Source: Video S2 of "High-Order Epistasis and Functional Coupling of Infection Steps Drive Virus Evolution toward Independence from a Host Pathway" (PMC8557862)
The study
The author examines how individual mutations in poliovirus proteins 2B, 2C and 3A affect steps of infection, in human rhabdomyosarcoma RD cells that have (WT) or lack the host lipid kinase PI4KB.

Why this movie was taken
It is part of a time-lapse comparison of mutant viruses. Cells were infected at a multiplicity of 10 with poliovirus pseudovirus whose genome carries EGFP in place of the capsid genes. Green EGFP is produced by infection and marks infected cells; grey is phase contrast. Two panels: top, 3A-R54W mutant; bottom, 2B-Q20H+3A-R54W double mutant. By file order these are RD(WT) cells (set 2), but no label in the frames shows the cell type, so this is not certain. Images were taken every 15 min; the printed clock (h:min) runs from 00:00 to about 23:45. A scale bar is printed in each panel (apparently 50 µm, hard to read).

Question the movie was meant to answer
When does EGFP appear in the cells, in how many, and does this differ between the two mutants?

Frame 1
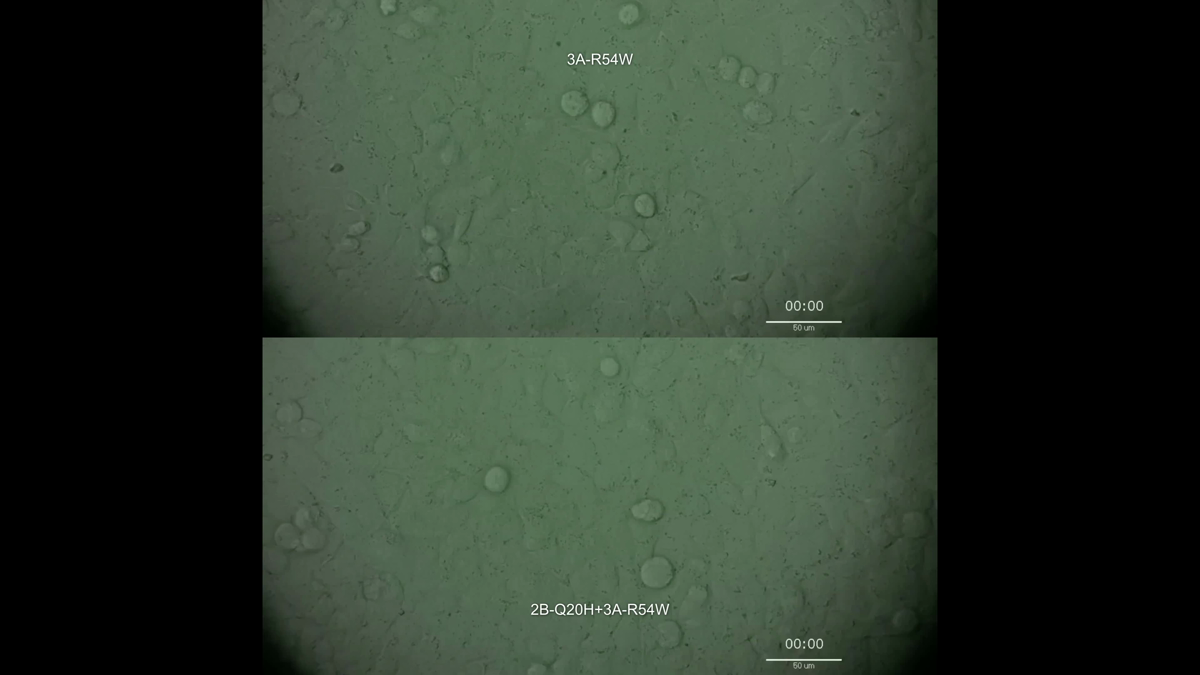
RD cells, a human muscle-tumour line, form a nearly continuous sheet in both panels, and no cell yet shows EGFP distinct from its neighbours. The diffuse haze follows the illumination and ignores cell outlines, so it is background rather than reporter. Most cells lie flat with faint borders. The scattered round cells, some paired or two-lobed, are probably dividing or loosely attached; rounding this early need not mean viral damage.

From other work, poliovirus enters through the receptor CD155 and releases a positive-strand RNA that ribosomes translate directly into a polyprotein, which viral proteases cut. Proteins including 2B, 2C and 3A remodel membranes into replication organelles. There, PI4KB makes the lipid PI4P, which brings in OSBP and cholesterol to support RNA synthesis. Because EGFP replaces the capsid genes, it is made with the replication proteins. Strong signal therefore mainly reports translation of amplified RNA, and since the genome encodes no capsid, infection should not spread by new particles.

The experiment asks whether adding 2B-Q20H to 3A-R54W changes when EGFP appears, and in how many cells. At this dose most cells should receive virus, so differences between cells would probably reflect steps after attachment. This frame is the baseline for both mutants.

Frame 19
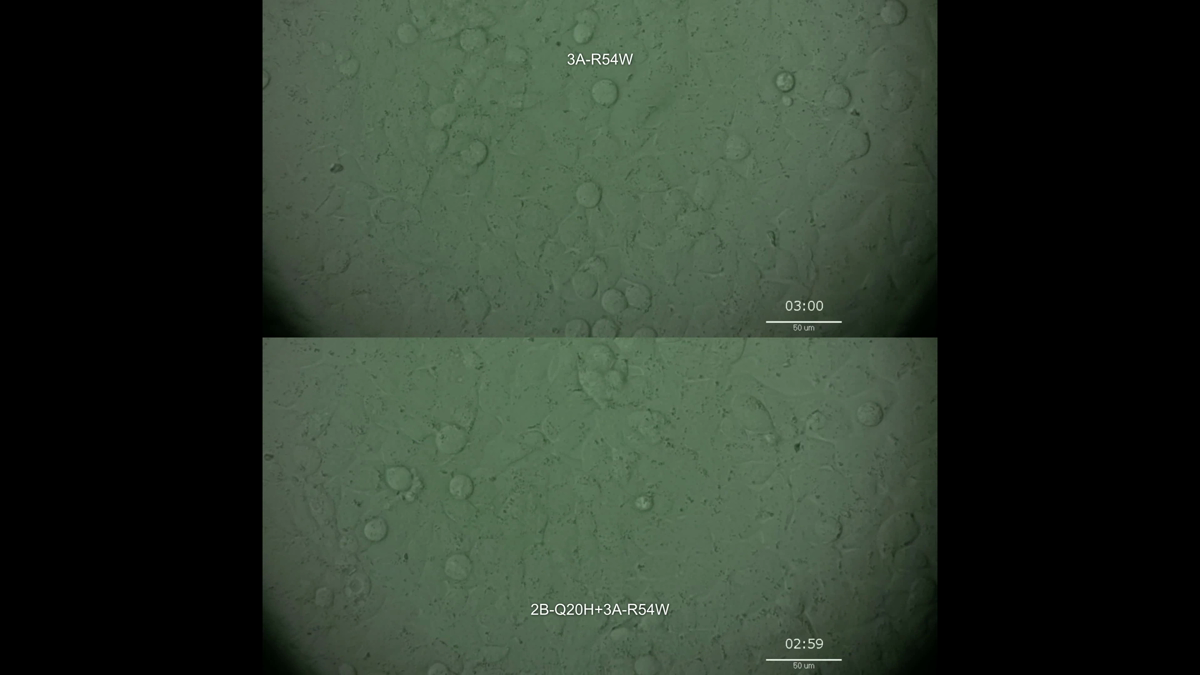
The infection is still silent by reporter: after three hours no cell in either panel shows EGFP above the background haze, so the mutants cannot yet be told apart. Incoming genomes are probably being uncoated, translated and starting to copy, but too little EGFP has accumulated, folded and matured to be seen. Absence of signal does not mean absence of viral RNA or protein.

Meanwhile the cells keep cycling. In the double-mutant panel, a large round cell is replaced within about 45 minutes by two smaller ones at the same place, and another becomes two-lobed, as in cytokinesis. Round cells elsewhere come and go while the sheet stays intact. This supports the earlier reading that most rounding is mitotic, and suggests that any viral shutoff of host functions has not yet stopped division. One small, refractile cell with blebs in the 3A-R54W panel persists and may be dying, but a single EGFP-negative cell cannot be attributed to virus.

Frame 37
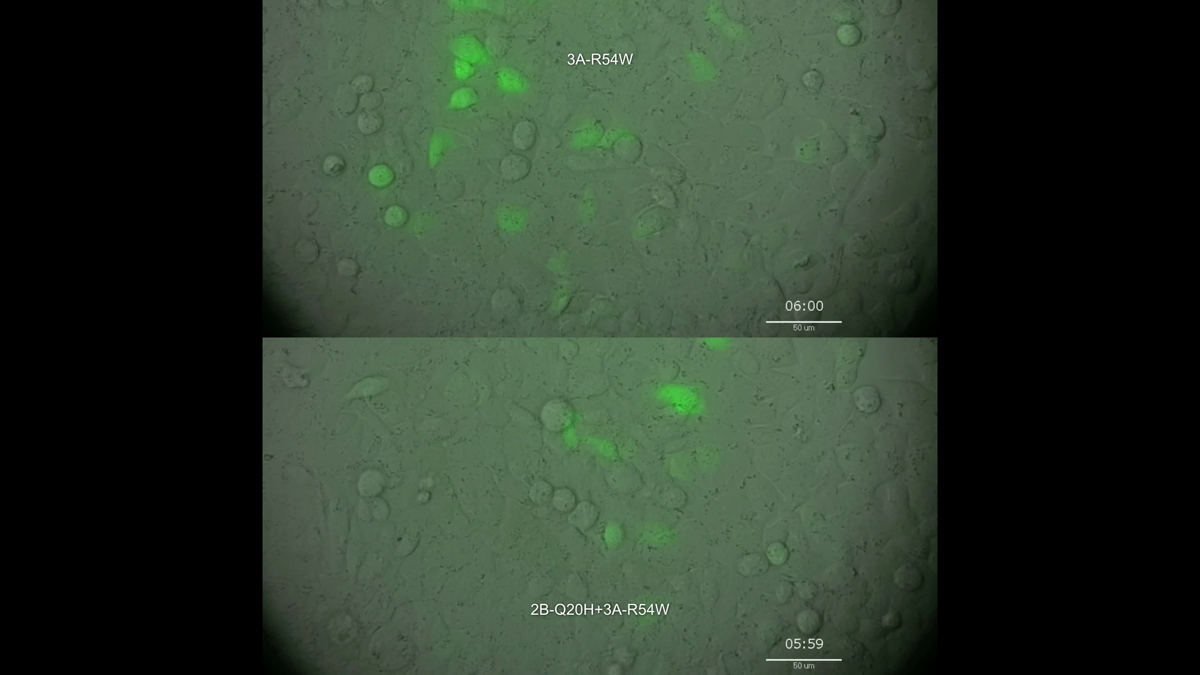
Viral gene expression has now become visible in both mutants. EGFP is first detectable in a few cells at about four hours, then climbs quickly over the next hour or two. That rise probably reflects copied RNA feeding back into translation, plus the delay of EGFP maturation. At this sampling the two mutants start at nearly the same time, but by six hours roughly fifteen or more cells are positive with 3A-R54W, against about eight to ten with the double mutant. One field each cannot show whether that gap is real.

Infection is unsynchronised: new faint cells keep appearing while earlier ones brighten, and most cells remain dark despite the high dose. The cluster of positive neighbours in the 3A-R54W field lights up almost together, which argues against spread between them.

Several early expressers there shrink from flat to compact or round, probably early cytopathic change; contraction also concentrates EGFP. Dark round cells persist, so rounding alone does not mark infection.

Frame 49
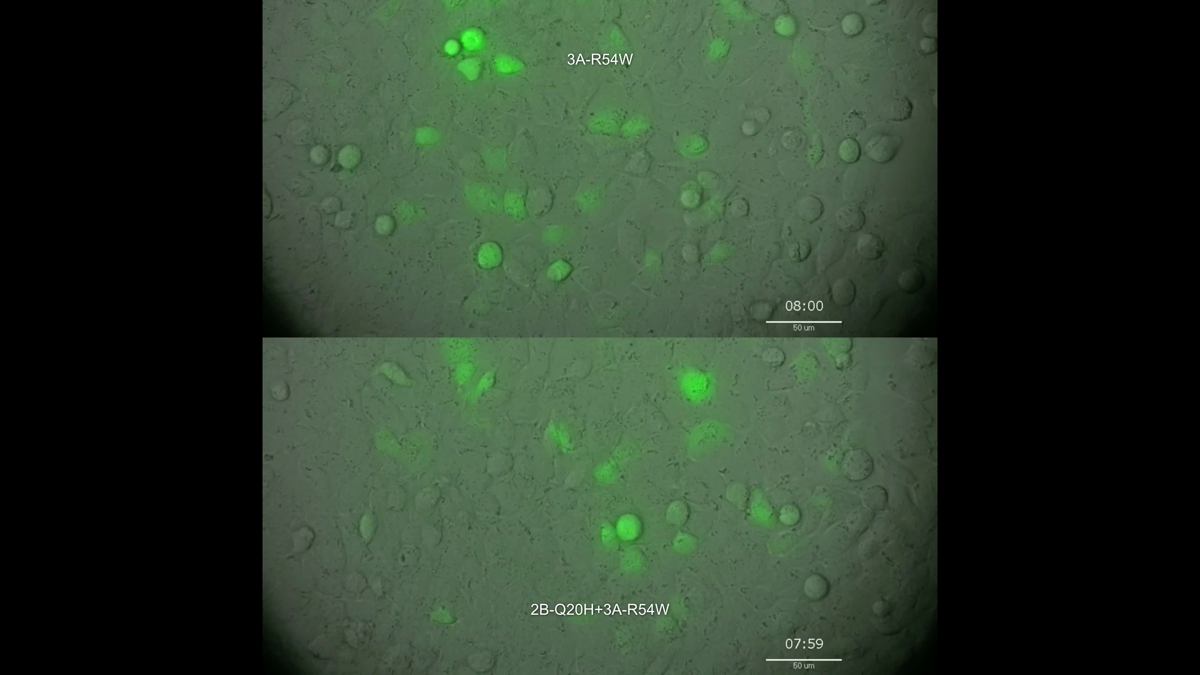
Infection is recruiting more cells in both mutants. By eight hours I count roughly 25 EGFP-positive cells with 3A-R54W and about 20 with the double mutant, so the earlier gap has narrowed in proportion. That weakens any idea of a strong early block from adding 2B-Q20H, though these are single fields. New expressers arise away from bright cells as well as beside them, consistent with first-round infections reaching detectable output late. Most cells remain dark.

Expression and shape change are only loosely coupled. One faint, flat double-mutant cell rounds within about 15 minutes, then brightens over the next hour, and the brightest cell there pulls in its extensions. In the 3A-R54W cluster, two cells become compact spheres. Yet another cell in that panel is round before EGFP appears. Two early round expressers there fade, perhaps through EGFP leakage or lifting out of focus.

Division continues among dark cells: one large round cell in the double-mutant panel becomes two-lobed beside positive neighbours.

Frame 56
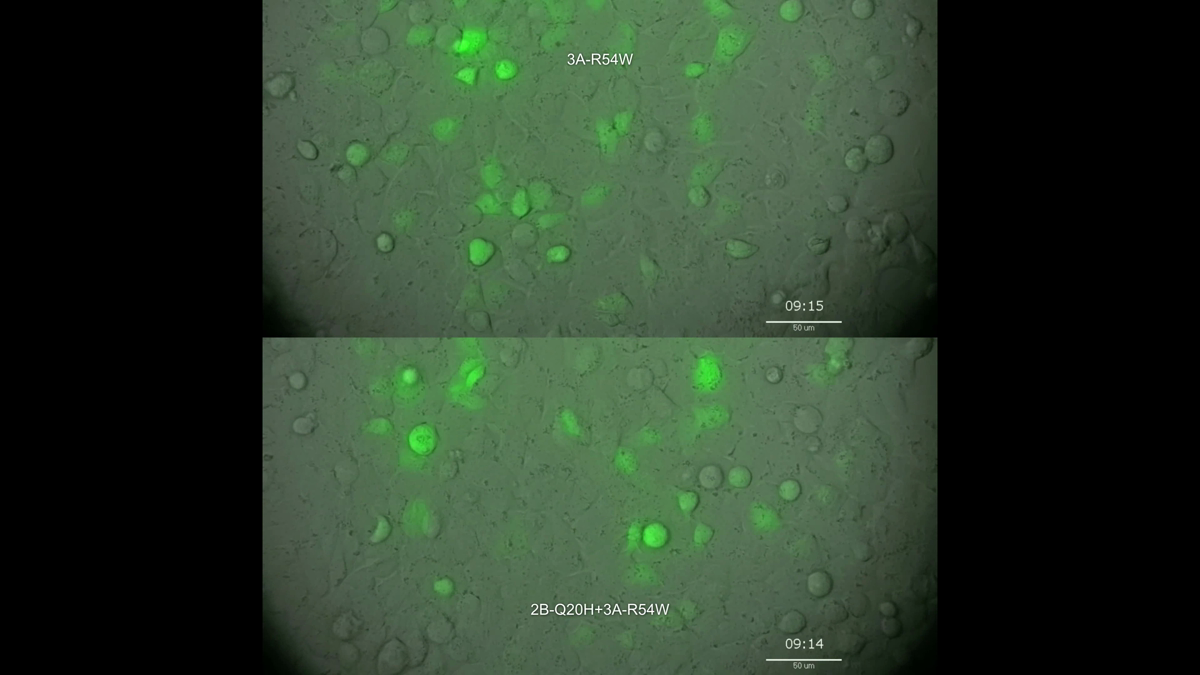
Both mutants are still adding new expressers while the earlier ones move deeper into infection. By 09:15 I count roughly 35 EGFP-positive cells with 3A-R54W and nearly 30 with the double mutant. The rise is therefore similar, and many of the newcomers are still flat and faint, as expected for genomes that crossed the detection threshold late.

The clearest single-cell sequence is in the double mutant. A faint, flat cell brightens strongly by about 08:45, begins to pull in around 09:00 and is a bright sphere by 09:14. This reverses the round-then-brighten order noted earlier. Reporter accumulation probably comes first here, with loss of adhesion and cytoskeletal support following, perhaps through viral protease activity; rounding then concentrates the EGFP further.

With 3A-R54W, a bright sphere becomes lobed between 09:00 and 09:15, and the small sphere in the early cluster loses its distinct outline. Both may mark later cytopathic change, though they remain bright, so wholesale EGFP leakage is not evident.

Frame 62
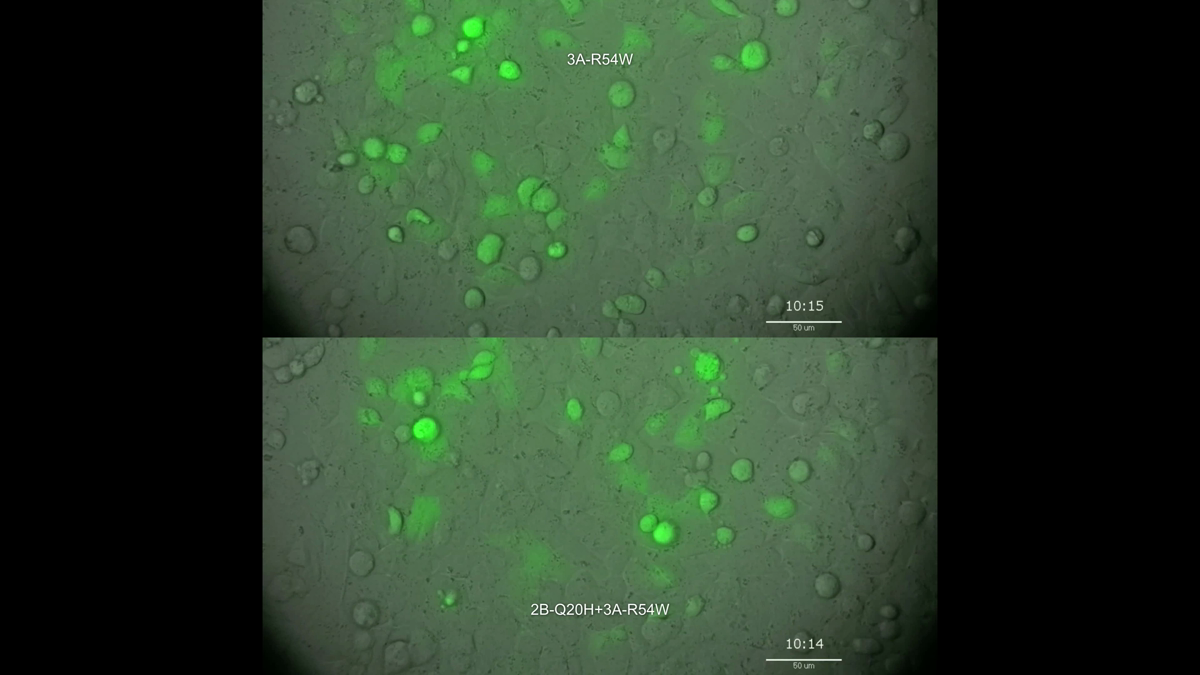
Infection is now visibly breaking down cell architecture in both mutants while recruitment is still fast. From 09:15 to 10:15 the EGFP-positive share of the field, glow included, rises from about 25 to 35% with 3A-R54W and from about 21 to 28% with the double mutant; the clearer cells number about 40 and low-to-mid 30s. In the 3A-R54W field, flat cells beside the early cluster go from barely detectable to strong within the hour. There, a large, flat, moderately bright cell also rounds into a bright sphere between 09:30 and 09:45, again expression before rounding.

Some double-mutant cells go further. One bursts into blebs by 09:29 but is compact again by 09:44, so blebbing can be transient, probably cortical contraction. A brighter neighbour puts out EGFP-filled blebs from about 10:00, which suggests they are still membrane-sealed. Another cell shrinks by 09:59, then fragments and dims, probably dying. Viral cytopathology or apoptosis could explain this; a few cells cannot show a mutant effect.

A dark round cell among a group of 3A-R54W expressers elongates and becomes waisted by 10:00, consistent with mitosis continuing where EGFP is absent.

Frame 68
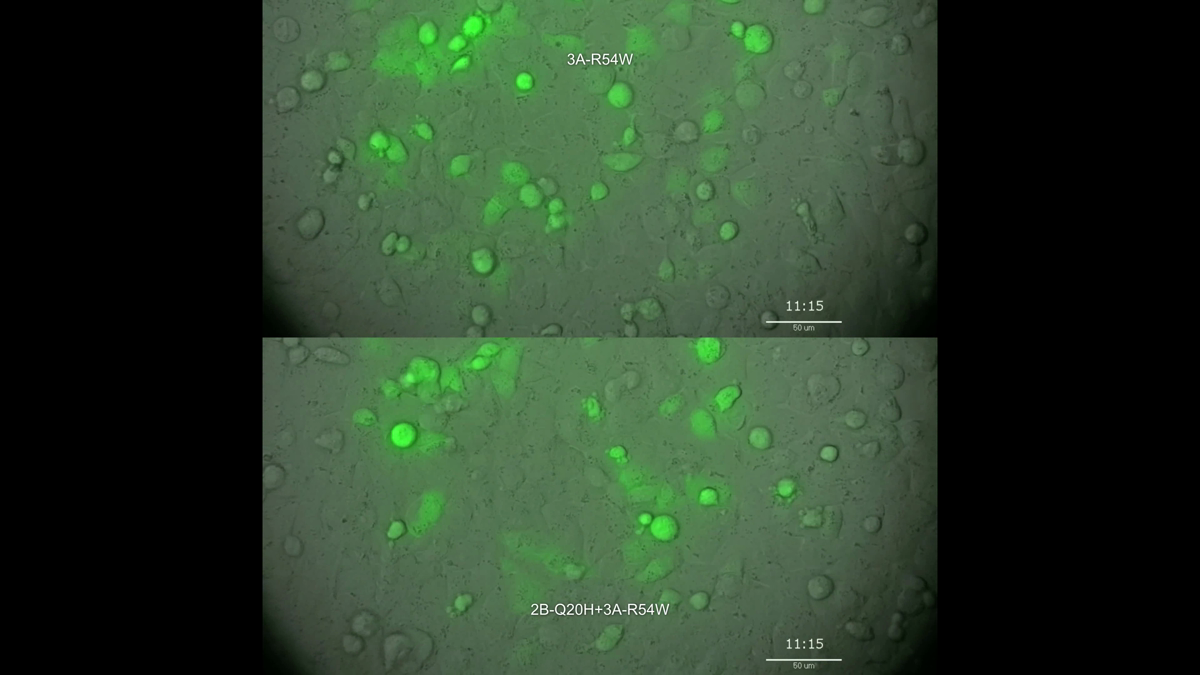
Cytopathic change is now outpacing new infection: recruitment slows sharply, with the EGFP-positive share of the field rising only from about 35 to 37% with 3A-R54W and 28 to 31% with the double mutant, and about 40 and high-30s positive cells, mostly those seen before. Both mutants contract and break down their hosts, so these fields show no clear difference.

In the double mutant, a compact expresser becomes lobed by 10:44 and ragged by 11:00, while a flat one contracts into a bright, blebbed ball. The cell that had put out EGFP-filled blebs is a smoother sphere by about 11:00 and stays bright, so some blebs were probably pulled back rather than shed, its membrane still largely sealed. With 3A-R54W, a polygonal cell rounds up by 10:45; a small bright sphere turns ragged and dimmer by 11:15, perhaps through late leakage.

EGFP-negative cells keep cycling. One dark round double-mutant cell is replaced by two adjoining cells between 11:00 and 11:15, consistent with cytokinesis, and a dark round 3A-R54W cell flattens, as after mitosis.

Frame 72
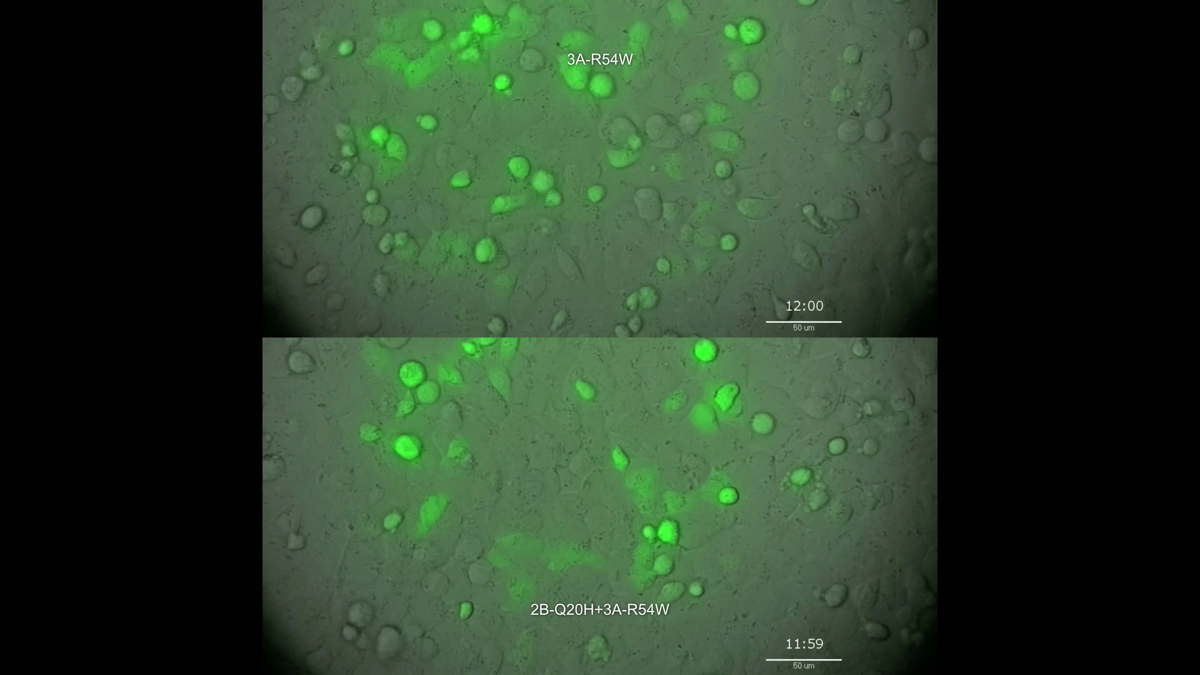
Infection is still recruiting a few late cells while established expressers collapse, and roughly 40 or more cells are EGFP-positive with 3A-R54W and high 30s with the double mutant, so there is still no clear difference. With 3A-R54W, a large, nearly dark round cell beside a bright sphere reaches a similar brightness by 11:45 without first flattening. Rounding can therefore precede visible EGFP; the cell may have been infected around mitosis or become cytopathic before the reporter was detectable. Nearby, a spread cell also slowly gains signal.

Fates diverge among older expressers. One flat 3A-R54W cell rounds up between 11:45 and 12:00. A ragged cell touching a bright sphere dims by 11:45 to a pale remnant while its partner stays bright, suggesting that its own membrane failed. In the double mutant, a large sphere shrinks abruptly by 11:44 but stays bright, so it probably lost volume without leaking much EGFP. The lobed cell there resolves into a smoother sphere, again suggesting that blebbing is not always terminal.

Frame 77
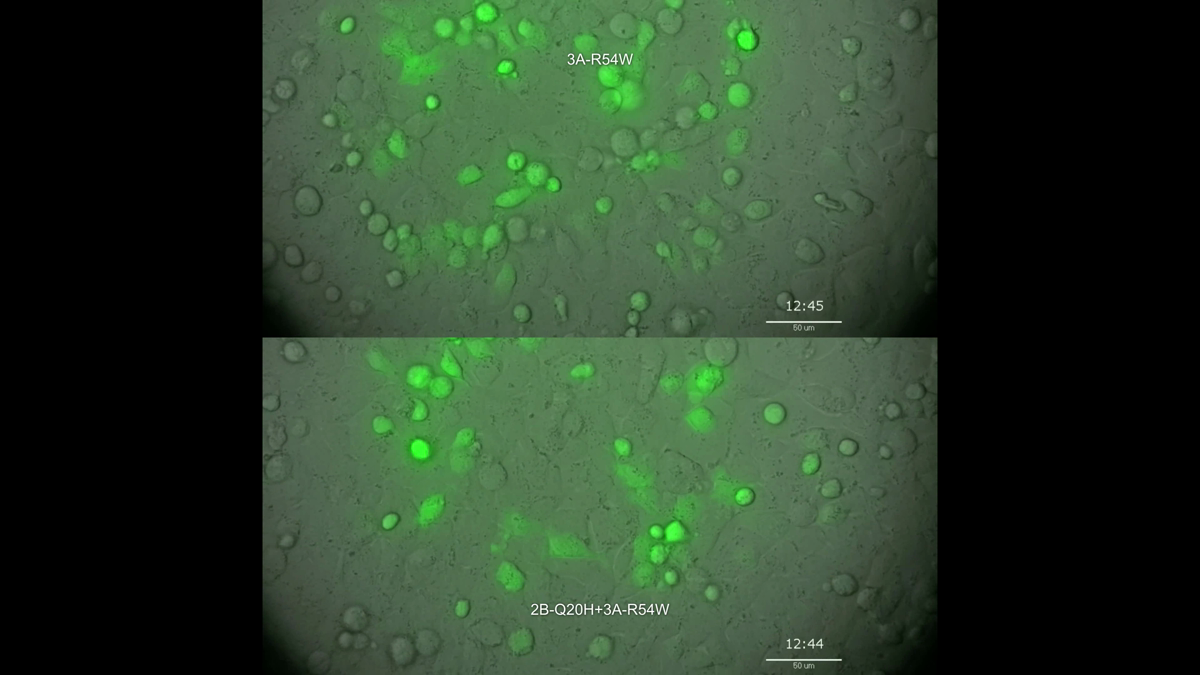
Collapse of infected cells now dominates, and with few clearly new expressers the totals stay near 40 for 3A-R54W and the mid-30s for the double mutant. Between 12:30 and 12:45 a patch of flat, faint 3A-R54W cells resolves into several rounded ones, while in the double mutant a flat, faint pair stays spread until 12:29 and then contracts into sharper, compact shapes by 12:44. Hours of slow expression therefore end in detachment within about 15 minutes, probably as adhesions and cytoskeleton fail past a threshold.

One bright double-mutant sphere at 11:59 is replaced by 12:14 with a larger, almost EGFP-free sphere in the same place, which persists. This suggests osmotic swelling and membrane rupture releasing the reporter, although the bright cell could have floated off and exposed another. A bright 3A-R54W sphere also disappears by 12:15, by lysis or detachment. From here, bright-cell counts increasingly underestimate cumulative infection, and these fields still show no clear mutant difference.

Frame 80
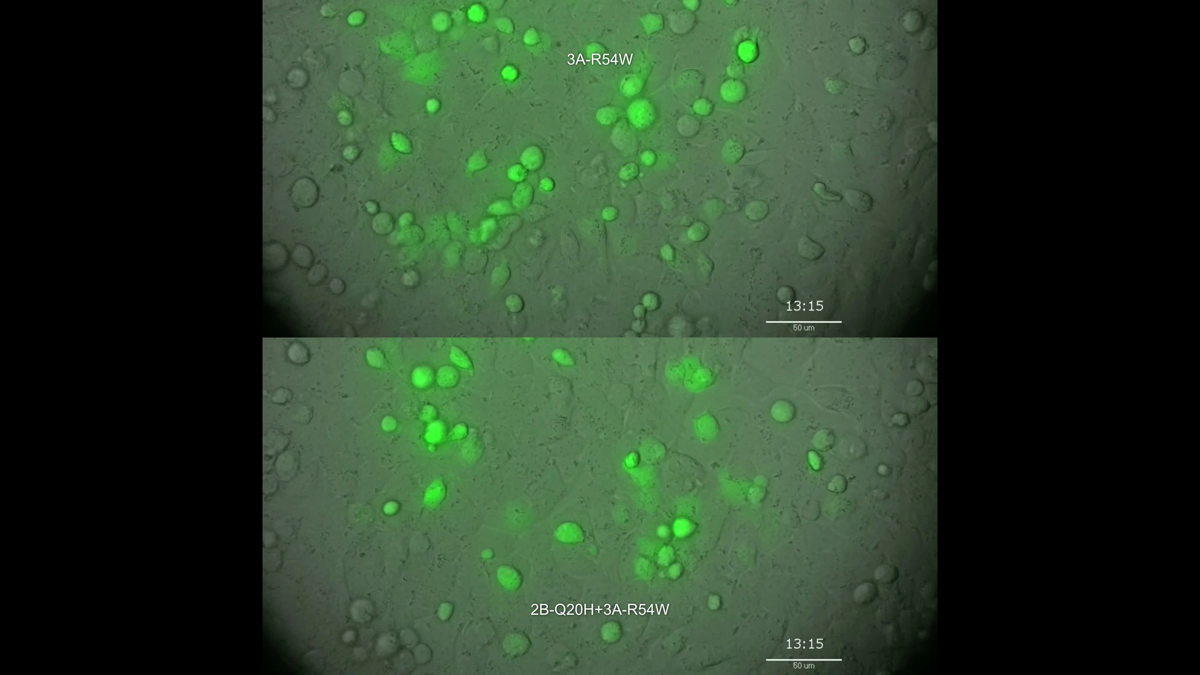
Infected cells continue to collapse in both mutants with little net recruitment, so the totals stay near 40 EGFP-positive cells for 3A-R54W and in the mid-30s for the double mutant.

In the double mutant, a flat, moderately bright cell draws in by 12:59 and is a brighter oval by 13:15, a further case of expression before rounding; its brightening need not mean new synthesis, since contraction concentrates EGFP. A neighbouring bright sphere holds its signal until 12:59, then is replaced by a dim, ragged body, probably because its membrane failed. The lobed cell farther away spreads out raggedly by 12:59 and is heavily blebbed but bright at 13:15, so it has not leaked completely.

With 3A-R54W, a nearly EGFP-free sphere shrinks by 13:00 and is a crumpled remnant by 13:15, so death is not confined to strong expressers; whether virus killed it is unknown. Nearby bright spheres change positions within 15 minutes, consistent with weakened adhesion.

